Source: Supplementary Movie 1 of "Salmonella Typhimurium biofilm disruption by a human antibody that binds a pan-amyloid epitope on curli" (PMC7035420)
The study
The authors grow Salmonella Typhimurium biofilms on glass coverslips and test how human antibodies that bind amyloid affect biofilms whose matrix contains curli, a bacterial amyloid fibre.

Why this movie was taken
It is the control condition of a bead assay; companion movies show biofilms grown with the amyloid-binding antibody 3H3 or with anti-CsgA serum. The description says both "untreated" and "0.5 mg/ml control antibody A6" (called 6A in the text), so which of the two is filmed is unsure. Biofilms were grown for 72 h and stained with Syto9 (bacteria, green). Red fluorescent 1 µm Crimson FluoSpheres were put on top for 10 min and excess beads were gently washed off. Time-lapse confocal microscopy, 63x; the text says beads were tracked over 20 min. Single panel, apparently a tilted 3D view. The green box with tick marks is a drawn frame and axes, not biofilm; the tick unit is not given. No clock is printed. The file repeats frames: 301 frames, about 23 distinct.

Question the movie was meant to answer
Do beads on or in a control biofilm move over time, and if so in which directions?

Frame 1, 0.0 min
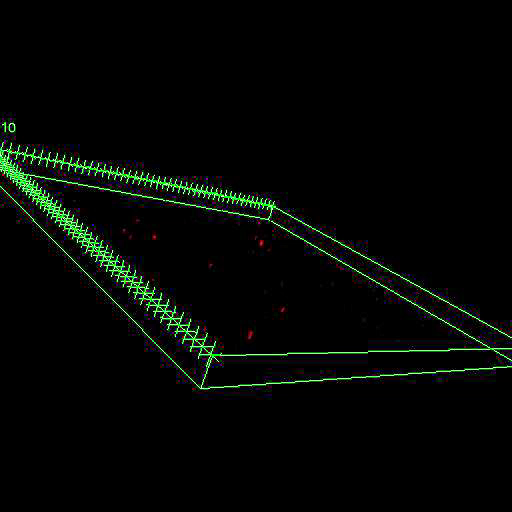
The system is a three-day-old *Salmonella* Typhimurium biofilm on glass, in which the bacteria live inside a matrix they secrete themselves. From other work, the cells export CsgA subunits, which polymerise on the surface nucleator CsgB into curli amyloid fibres. Curli, together with cellulose and extracellular DNA, tie neighbouring cells to each other and to the surface, giving an elastic mesh that resists flow and keeps out large particles.

The 1 µm beads are passive probes about as wide as a bacterium. A tight, cross-linked mesh should hold them at the surface, where they may jiggle slightly. A looser one should let them wander or sink between the cells. This control biofilm therefore sets the baseline for judging whether an amyloid-binding antibody loosens the matrix.

At the start, roughly ten beads remain after the wash, scattered singly or in small loose groups, so at least these were probably retained by the biofilm, although some could be resting on exposed glass. The Syto9-stained bacteria cannot be made out in this rendering, so neither the biofilm surface nor bead depth relative to it can be read. The beads' slight elongation is probably axial blur rather than motion, and a single time point cannot yet show whether the matrix holds them.

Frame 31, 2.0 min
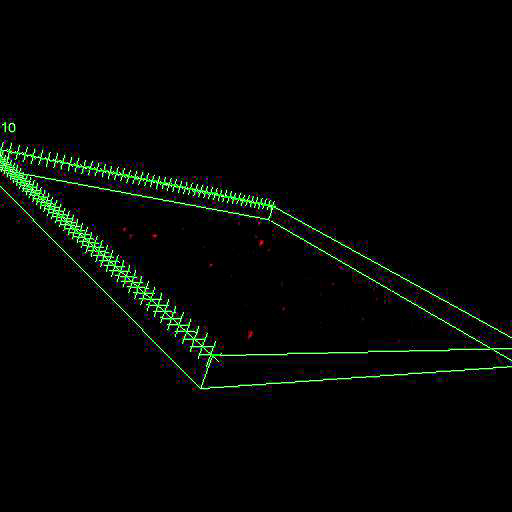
The biofilm holds most of its beads in place over these two minutes. The brightest ones, and most of the dimmer ones, keep their positions relative to one another, while all of them shift together by about a fifth of a bead's width, more likely stage or focus drift than yielding matrix. From general physics, a free 1 µm bead in water would wander roughly 10 µm in a minute by Brownian motion, so these beads are probably stuck to the matrix, or to bare glass, rather than floating above it.

Three beads behave differently. One dim member of the loose cluster and a faint spot beside the drawn axis are no longer visible, and one isolated bead falls to about a third of its signal with no more displacement than the others. Because neighbouring beads stay bright, general bleaching is unlikely. The lost beads may have been weakly bound and detached, or left the imaged depth, and the dimmed one may have shifted vertically, but uneven focus or compression could also hide faint beads. This is a single step and gives no speed or path.

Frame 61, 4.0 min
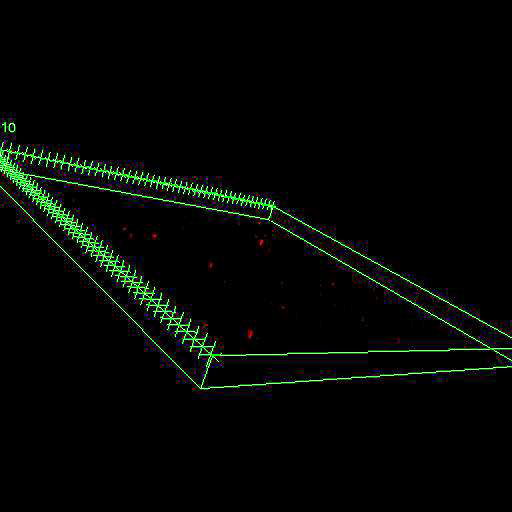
The biofilm keeps its hold on the beads for a second two-minute interval. Every clearly visible bead stays where it was relative to its neighbours, with no resolvable shared drift in this step and no spreading of the loose groups. Holding for four minutes strengthens the case for attachment, probably to a matrix whose curli and cellulose mesh yields little, though beads stuck to bare glass would look the same.

What changes is brightness, and in both directions: an isolated bead in the middle of the field nearly doubles in signal, while two dim members of the loose group fade by about a third. Bleaching alone cannot brighten a bead, so small vertical shifts of bead or biofilm, or uneven focus and compression, are more likely. Such gains without movement also weaken the earlier dimming and disappearances as evidence for detachment. A signal overlapping the drawn axis becomes clearer, but a weak trace lay near the same place at 0.0 and 2.0 min, so it is better read as a held bead coming into view than as an arrival.

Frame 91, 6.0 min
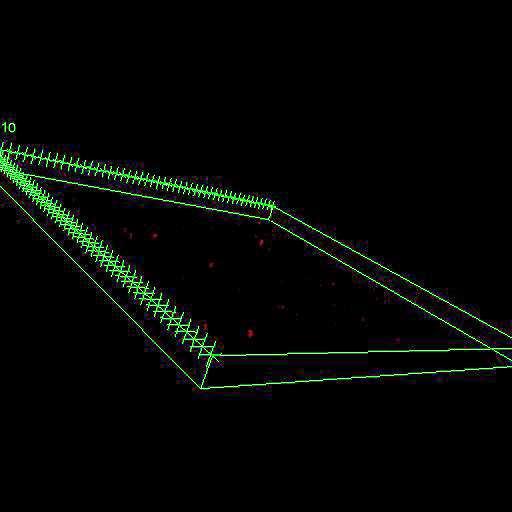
The biofilm still holds its beads six minutes in, as expected if the matrix grips them firmly. Each bright bead keeps its place relative to the others to within about its own width, and none follows a path across the field. From general physics, a bead held by an elastic mesh jiggles around a fixed point, while one in a yielding fluid drifts further with time. The lack of independent, accumulating displacement therefore favours attachment, though adhesion to bare glass is still not excluded.

The signal overlapping the drawn axis has persisted, so it is probably a real bead held in place. In the loose group one dim member fades again while its neighbour brightens, one faint spot nearly disappears, and a spot near the opposite edge, already visible at 4.0 min, brightens slightly. The isolated bead that dimmed by 2.0 min now looks broader, as if double, without a clear shift. Because these changes are small and faint, they are weak evidence for detachment, arrival or vertical movement.

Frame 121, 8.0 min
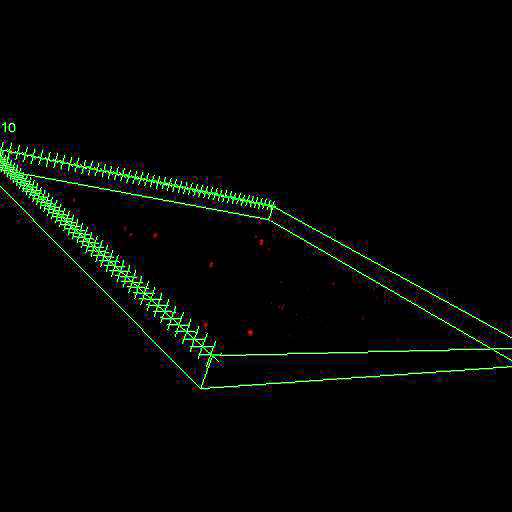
The biofilm continues to show no sign of yielding. Every clearly visible bead, including the loose group and the bead overlapping the drawn axis, stays within about its own width of where it was two minutes earlier. The small offsets that remain are mostly shared: the clear beads all shift the same way by about a fifth of a bead's width, bringing their common displacement since the start to about half a width. Beads creeping through a softening mesh should separate at different rates, so movement together is better explained by stage or focus drift, or by the whole layer shifting as one. Holding is still better supported than creep between beads, although beads stuck to bare glass would behave the same way.

Only the faint signals change otherwise. The spot near the opposite edge fades to a trace, so it gives no support for a bead settling there. Another faint spot now shows in a far corner, while some dim outlying beads fade in place. With brightness coming and going like this, slight vertical shifts or detection limits explain it better than beads detaching or moving through the matrix.

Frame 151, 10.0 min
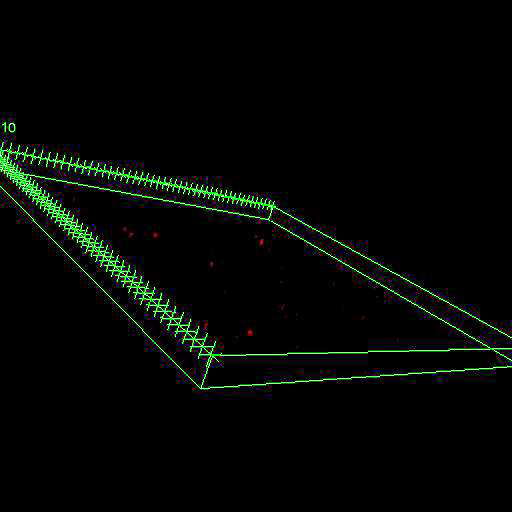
The biofilm remains mechanically quiet at ten minutes, with all the brighter beads, from the loose group to the isolated bead in the middle of the field, still within about a bead's width of their 8.0 min positions. The beads also report on the cells beneath: swimming or dividing bacteria could push them about, and no such displacement shows. From other work, *Salmonella* making curli and cellulose under the regulator CsgD tends to shut down flagellar motility, and cells in mature biofilms grow slowly. A settled population in a stiff matrix would probably give this stillness, but the bacteria cannot be seen here, and beads on bare glass would also stay put.

The bead overlapping the drawn axis and an outlying dim bead fade in place, while the loose group's dimmer members brighten slightly. Faint specks appear elsewhere, too weak to count as arriving beads. These changes match the earlier flicker and show no detachment or sinking.

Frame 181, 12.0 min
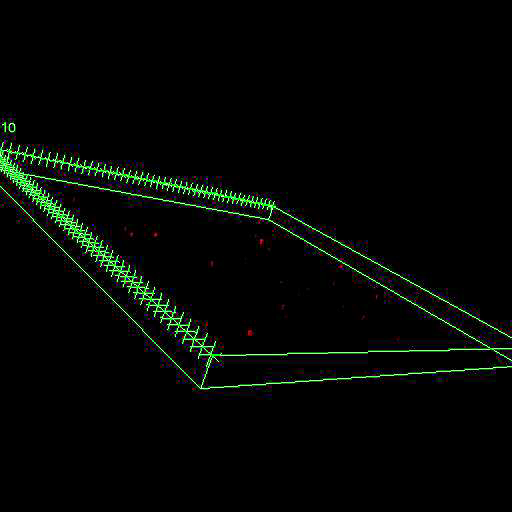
The biofilm still gives its beads no visible freedom: the clearly visible ones, including the loose group and the bead in the middle of the field, keep their places to within about a bead's width from 10.0 to 12.0 min. From general physics, staying within 1 to 2 µm over two minutes implies mobility tens to hundreds of times below that of a free bead in water. That is only a rough limit, since the scale is not given and the blurred beads may look wider than 1 µm. Such confinement is probably due to firm adhesion to a cross-linked matrix, though bare glass could do the same.

One member of the loose group fades in place and the bead overlapping the drawn axis stays dim. Along the far edge, a spot only faintly present at 10.0 min now stands out where it overlaps the drawn frame, and a dim neighbour along the same edge brightens in place in the same step. No path leads to either. Two beads on one side gaining signal together fit beads coming back into detection, perhaps through a slight tilt or depth shift, better than a new arrival.

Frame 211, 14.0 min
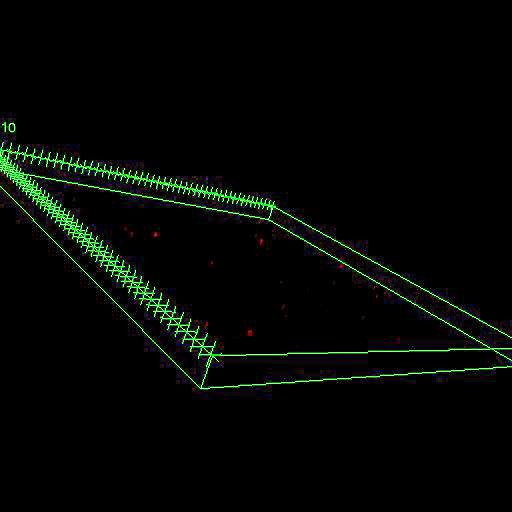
The biofilm barely changed between 12.0 and 14.0 min: the clearly visible beads keep their spacing, with no spreading and no path across the field. Their common shift adds less than a tenth of a bead's width, in the same direction as before. The spot that stood out at the far edge at 12.0 min is still there, so it is probably a real bead and is stationary too.

Neighbouring beads change brightness in opposite directions: in the loose group, one brightens and another dims, while the mid-field bead and several fainter ones fade in place. This is within the earlier flicker and gives no evidence of sinking or release.

Biofilms are known from other work to be viscoelastic, flowing slowly under sustained load. These beads feel little beyond thermal forces and their own small weight, so their stillness probably reports local adhesion to the matrix, or to bare glass, and not how the biofilm would resist stronger shear.

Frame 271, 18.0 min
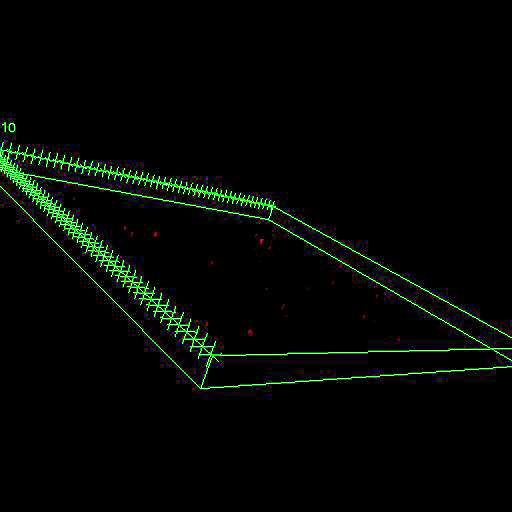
The biofilm still keeps hold of its clearly visible beads from 14.0 to 18.0 min: the loose group, the mid-field bead and the bright outlying ones stay within about a bead's width of their places, and their common shift adds only about a tenth of a width. A 1 µm bead on a curli-rich surface probably touches many fibres at once. Contacts could break and re-form without freeing it, though a bead stuck to bare glass would look as still.

The far-edge bead holds through 16.0 min and then fades to a trace by 18.0 min. A faint spot a short way inward is no sign of a hop, because it was already there in earlier images while the far-edge bead was bright. Fading in place is therefore the better reading. Meanwhile a dim outlying bead brightens where it sits by 16.0 min and stays so, and a faint neighbour of one bright bead, seen before, shows more clearly, so signal is again both gained and lost without travel.

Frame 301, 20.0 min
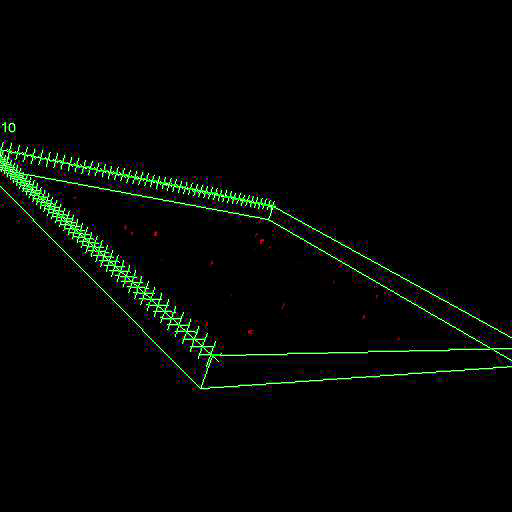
The biofilm did not visibly loosen between 18.0 and 20.0 min: the loose group, the mid-field bead and the outlying beads all keep their places to within about a bead's width. The faint signals near the far edge also stay put. Only very faint specks come and go, within the earlier flicker.

Over the 20 minutes, then, this control shows no bead travelling on its own. The beads have instead shifted together by nearly one bead's width, roughly parallel to the short depth edge of the drawn box, which suggests focus drift or a small rise or fall of the whole layer. Curli and cellulose probably keep the matrix cross-linked enough to hold the beads, with bacterial activity beneath too weak to displace them. From other work, 1 µm beads on curli-containing *Salmonella* biofilms also moved very little over about 20 minutes and moved more on curli mutants (PMC7925071). The movie cannot itself assign that hold to curli, exclude beads on bare glass, or show whether control antibody was present. It is a baseline: if beads in antibody-treated biofilms wander under the same conditions, that would suggest a looser matrix or weaker bead attachment.

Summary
*Salmonella* in a three-day biofilm live inside a matrix they secrete. From other work, curli amyloid, cellulose and extracellular DNA link the cells into an elastic mesh, which a 1 µm bead sitting on it can probe. The beads left after washing behave as if anchored. From 0.0 to 20.0 min the bright ones keep their spacing, and none wanders off, although a free bead would be expected to leave within minutes. From other work, beads on curli-containing *Salmonella* biofilms likewise moved very little over about 20 minutes, and more on curli mutants (PMC7925071).

The beads do share a slow shift of nearly one bead width in total, about three quarters of it by 14.0 min. They move together, so stage or focus drift is likelier than separate bead motion.

Faint signals change more. One member of the loose group and a faint spot beside the drawn axis are lost by 2.0 min, one isolated bead dims by then and stays dim, and a far-edge bead, weakly present earlier, is clearest from 12.0 to 16.0 min. Firm matrix adhesion probably explains the overall stillness, but the bacteria are not visible, so bare glass remains possible.

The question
The movie answers it partly. The clearly visible beads do not travel independently: after the common shift is removed, their positions scatter by only about a third of a bead width over 20 minutes. The shared shift has one direction in this tilted view, roughly parallel to the depth edge of the drawn box, so it is probably vertical, although a sideways shift could project the same way. Wandering would have been visible: in the companion movie with anti-CsgA serum, many beads change place by more than a bead width between successive images. In the companion with 3H3, most beads in the file also stay put, so the contrast with this control is not obvious by eye.

Vertical movement of single beads is unresolved, because dimming in place could mean sinking, lifting or imaging limits. The fading far-edge bead did not hop: the faint spot further inward was there throughout. Without visible bacteria or a usable scale, the movie cannot show whether beads lay on or within biofilm, or whether antibody A6 was present.

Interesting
1. The beads shift together, without spreading, along the apparent depth direction. The biofilm could be relaxing or swelling as one elastic sheet after the wash, but focus drift is likelier (low confidence in biology). Beads fixed to bare glass in the same field would separate the two.

2. One isolated bead, bright at 0.0 min, is dim by 2.0 min and remains so, moving only with the others. It could be settling into a soft pocket of matrix, but focus or detection could do the same (low confidence). Depth tracking against Syto9-stained cells, with a curli-deficient *csgA* mutant for comparison, would test this.

3. Two dim beads are lost within the first two minutes, and no comparably clear bead is lost later. Adhesion may be patchy, with weakly bound beads shed soon after the wash while the rest hold, though the two could simply have left the imaged depth (low confidence). Faster imaging of many beads from the moment of washing, with curli and cellulose stained, would show whether dwell time follows local matrix.

